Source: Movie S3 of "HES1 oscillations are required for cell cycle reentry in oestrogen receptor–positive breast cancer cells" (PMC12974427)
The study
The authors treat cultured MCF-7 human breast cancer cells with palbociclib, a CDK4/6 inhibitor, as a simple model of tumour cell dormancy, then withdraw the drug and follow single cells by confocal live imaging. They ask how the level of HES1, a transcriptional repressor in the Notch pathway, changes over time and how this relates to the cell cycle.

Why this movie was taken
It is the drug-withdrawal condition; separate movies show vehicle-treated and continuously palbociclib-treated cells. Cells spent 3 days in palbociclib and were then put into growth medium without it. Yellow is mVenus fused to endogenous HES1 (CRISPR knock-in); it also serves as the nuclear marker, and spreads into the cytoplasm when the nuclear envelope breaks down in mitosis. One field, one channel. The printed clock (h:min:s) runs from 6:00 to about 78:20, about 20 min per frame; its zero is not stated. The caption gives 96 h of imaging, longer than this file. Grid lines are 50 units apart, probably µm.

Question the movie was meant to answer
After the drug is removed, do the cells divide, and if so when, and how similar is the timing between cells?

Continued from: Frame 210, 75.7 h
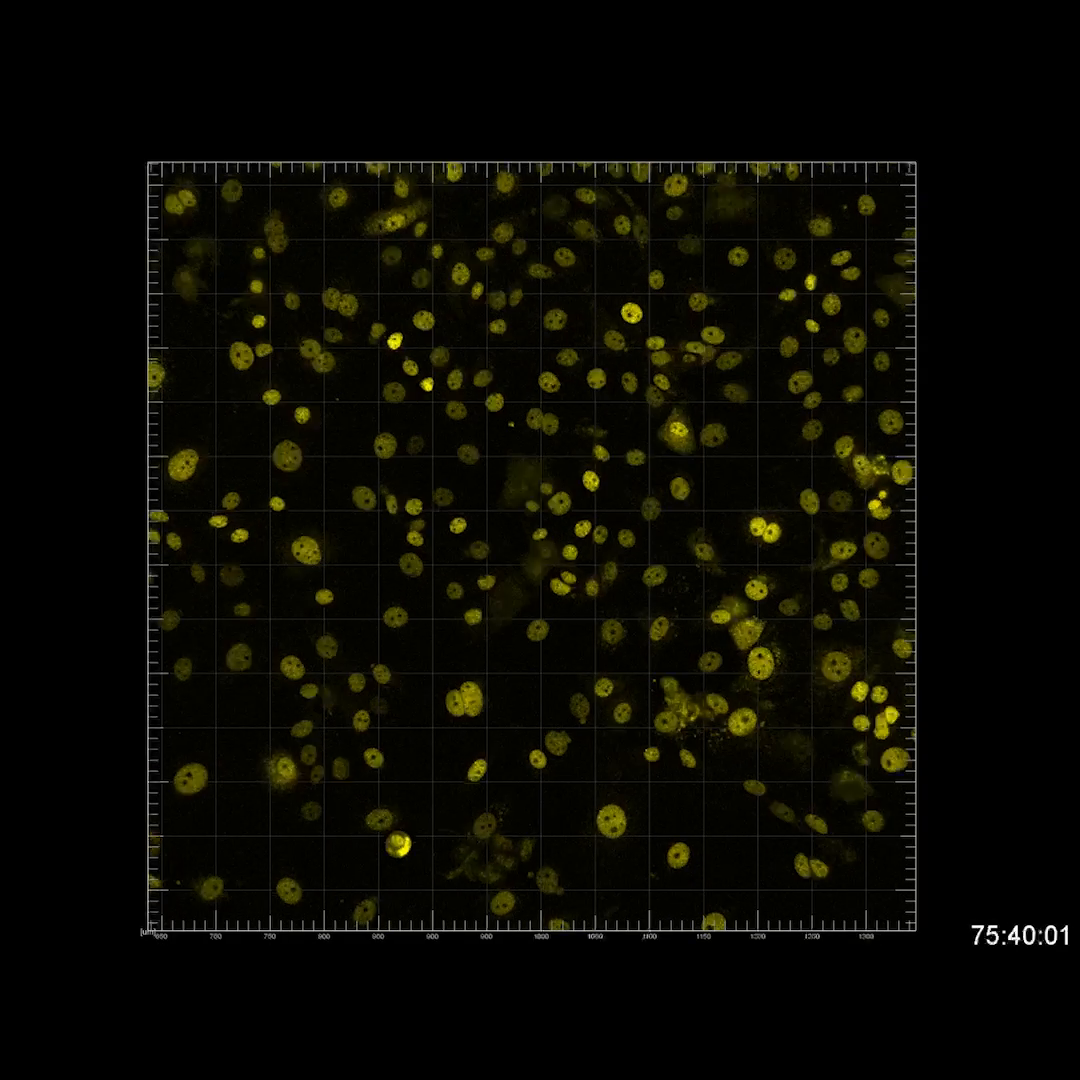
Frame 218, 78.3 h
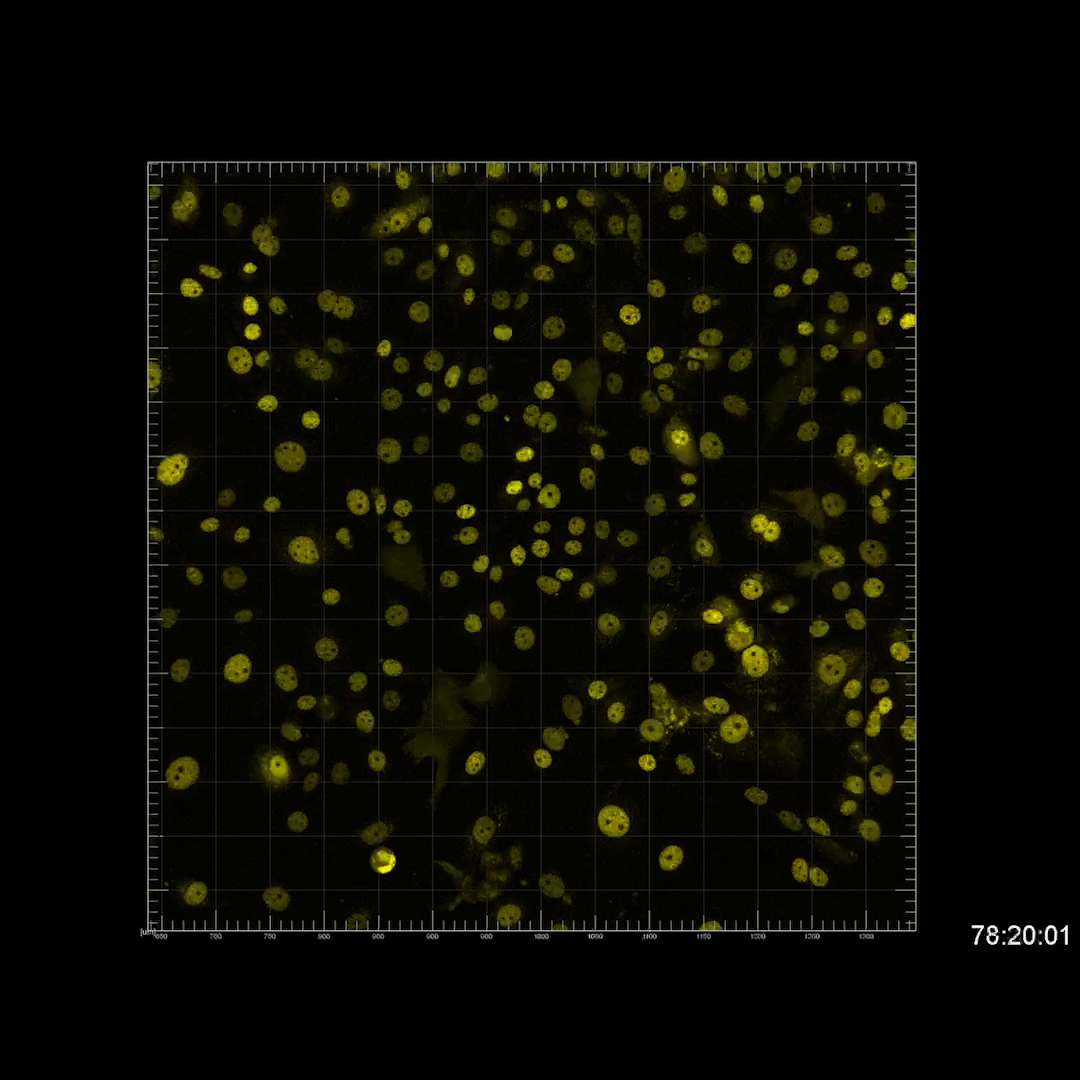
The large touching pair of nuclei in the lower central area enters mitosis: both nuclei are intact at 76:00, and by 76:40 one shared, very dim HES1 cloud replaces them. This is the unequal pair left touching when a probable binucleate cell split into three nuclei at 17:00-18:20, so it is a second division, some 58 h later, rather than a first escape from arrest. Joint envelope breakdown again suggests one binucleate cell, since a shared cytoplasm carries the same mitotic kinase activity to both nuclei. The long interval contrasts with the 22-29 h of ordinary families, perhaps because extra or damaged DNA slowed the cycle. By 78:20 the cloud is angular, with a long tail and a narrow-necked lobe, perhaps the start of another irregular or multipolar cleavage; no daughter nuclei are visible.

The delayed body in the crowded centre probably finishes mitosis, with small nuclei beside it by about 78:00. Just above, another diffuse cell yields small nuclei by 77:00 that are bright by 78:20, repeating the HES1 pulse after mitosis. New diffuse cells appear left of the centre and at upper right.

The movie's answer: released cells do divide, beginning at 8:40 and in a loose wave that peaks around 16-21 h and tapers by 28 h, with late stragglers; later divisions are increasingly out of step.

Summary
Palbociclib holds MCF-7 cells in G1 by keeping Rb active. After withdrawal, CDK4/6 can inactivate Rb, but cells must still cross S phase and G2 before dividing. At 6:00 the cells look like interphase cells, with severalfold differences in HES1. The first division runs from 8:40 to 9:40. Many cells enter mitosis at 17:00-18:20, and the wave tapers by 28:40, with stragglers until about 36 h. Divisions resume at 39:00 and continue out of step, with a denser period from about 67 h. Nuclei in the field rise from about 150 to about 210 by 24 h and 265 by 78 h, despite a loss of debris and loose cells at 49:40.

HES1 spreads through the cytoplasm at mitosis and returns to daughter nuclei. It then usually overshoots, peaking about two hours later, probably by new synthesis or stabilisation followed by autorepression and rapid turnover. It also rises and falls during interphase.

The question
Yes, released cells divide, and the controls support this: nuclei barely increase under continuous palbociclib (about 160 to 177 in 49 h) but rise from about 290 to 810 with vehicle. Timing is loosely synchronised. Of 32 first-wave sister pairs recognised automatically (some, including the earliest, are missed), 21 formed between 16:00 and 21:00. The mitoses resuming at 39:00-39:20 are largely second divisions: families followed through both rounds took about 22-29 h between them, so synchrony erodes.

Not all cells divide. At least 24 nuclei, about one in six of those present at the start, could be followed from the first frames to near the end without division; this is a minimum, since cells leave the field and tracks break. The clock's zero is unstated, so I cannot give time since withdrawal.

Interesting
1. The HES1 pulse after mitosis is common. Among 109 daughters followed, nuclear HES1 peaked a median of 2.3 h after nuclei re-formed (middle half 2-3 h), and in about 70% the peak exceeded the level at 5-8 h by over 20%. Total nuclear signal also overshot, so small nuclear size alone does not explain it. Sisters often share it but differ in amplitude (45:40-48:40) or duration (41:20-43:40), and the pair formed by 60:20 lacks it. Confidence is high that it occurs; its cause is untested. A constitutive nuclear marker and Notch inhibition would help.

2. Release is not uniformly successful. Eight of the 24 undivided nuclei enlarged by over half, so growth can continue without division. A probable binucleate cell divided into three nuclei at 17:00-18:20; two stayed touching and broke down together only at 76:40. In other cells, prolonged CDK4/6 inhibition impairs DNA replication after release, causing withdrawal or chromosome missegregation (PMC8922273). That could apply here, but nothing in this movie reports DNA damage. Confidence in the events is good, in the cause low; DNA, membrane and CDK2-activity reporters would test it.

3. A swelling, vacuole-like space bends a bright nucleus into a crescent. While bent its visible area falls by about a third while its HES1 becomes more concentrated, and total signal is similar before, during and after (near 39, 45 and 58 h). Compression can therefore mimic an HES1 pulse. Confidence is moderate, because one plane may miss part of the nucleus; z-stacks would decide.

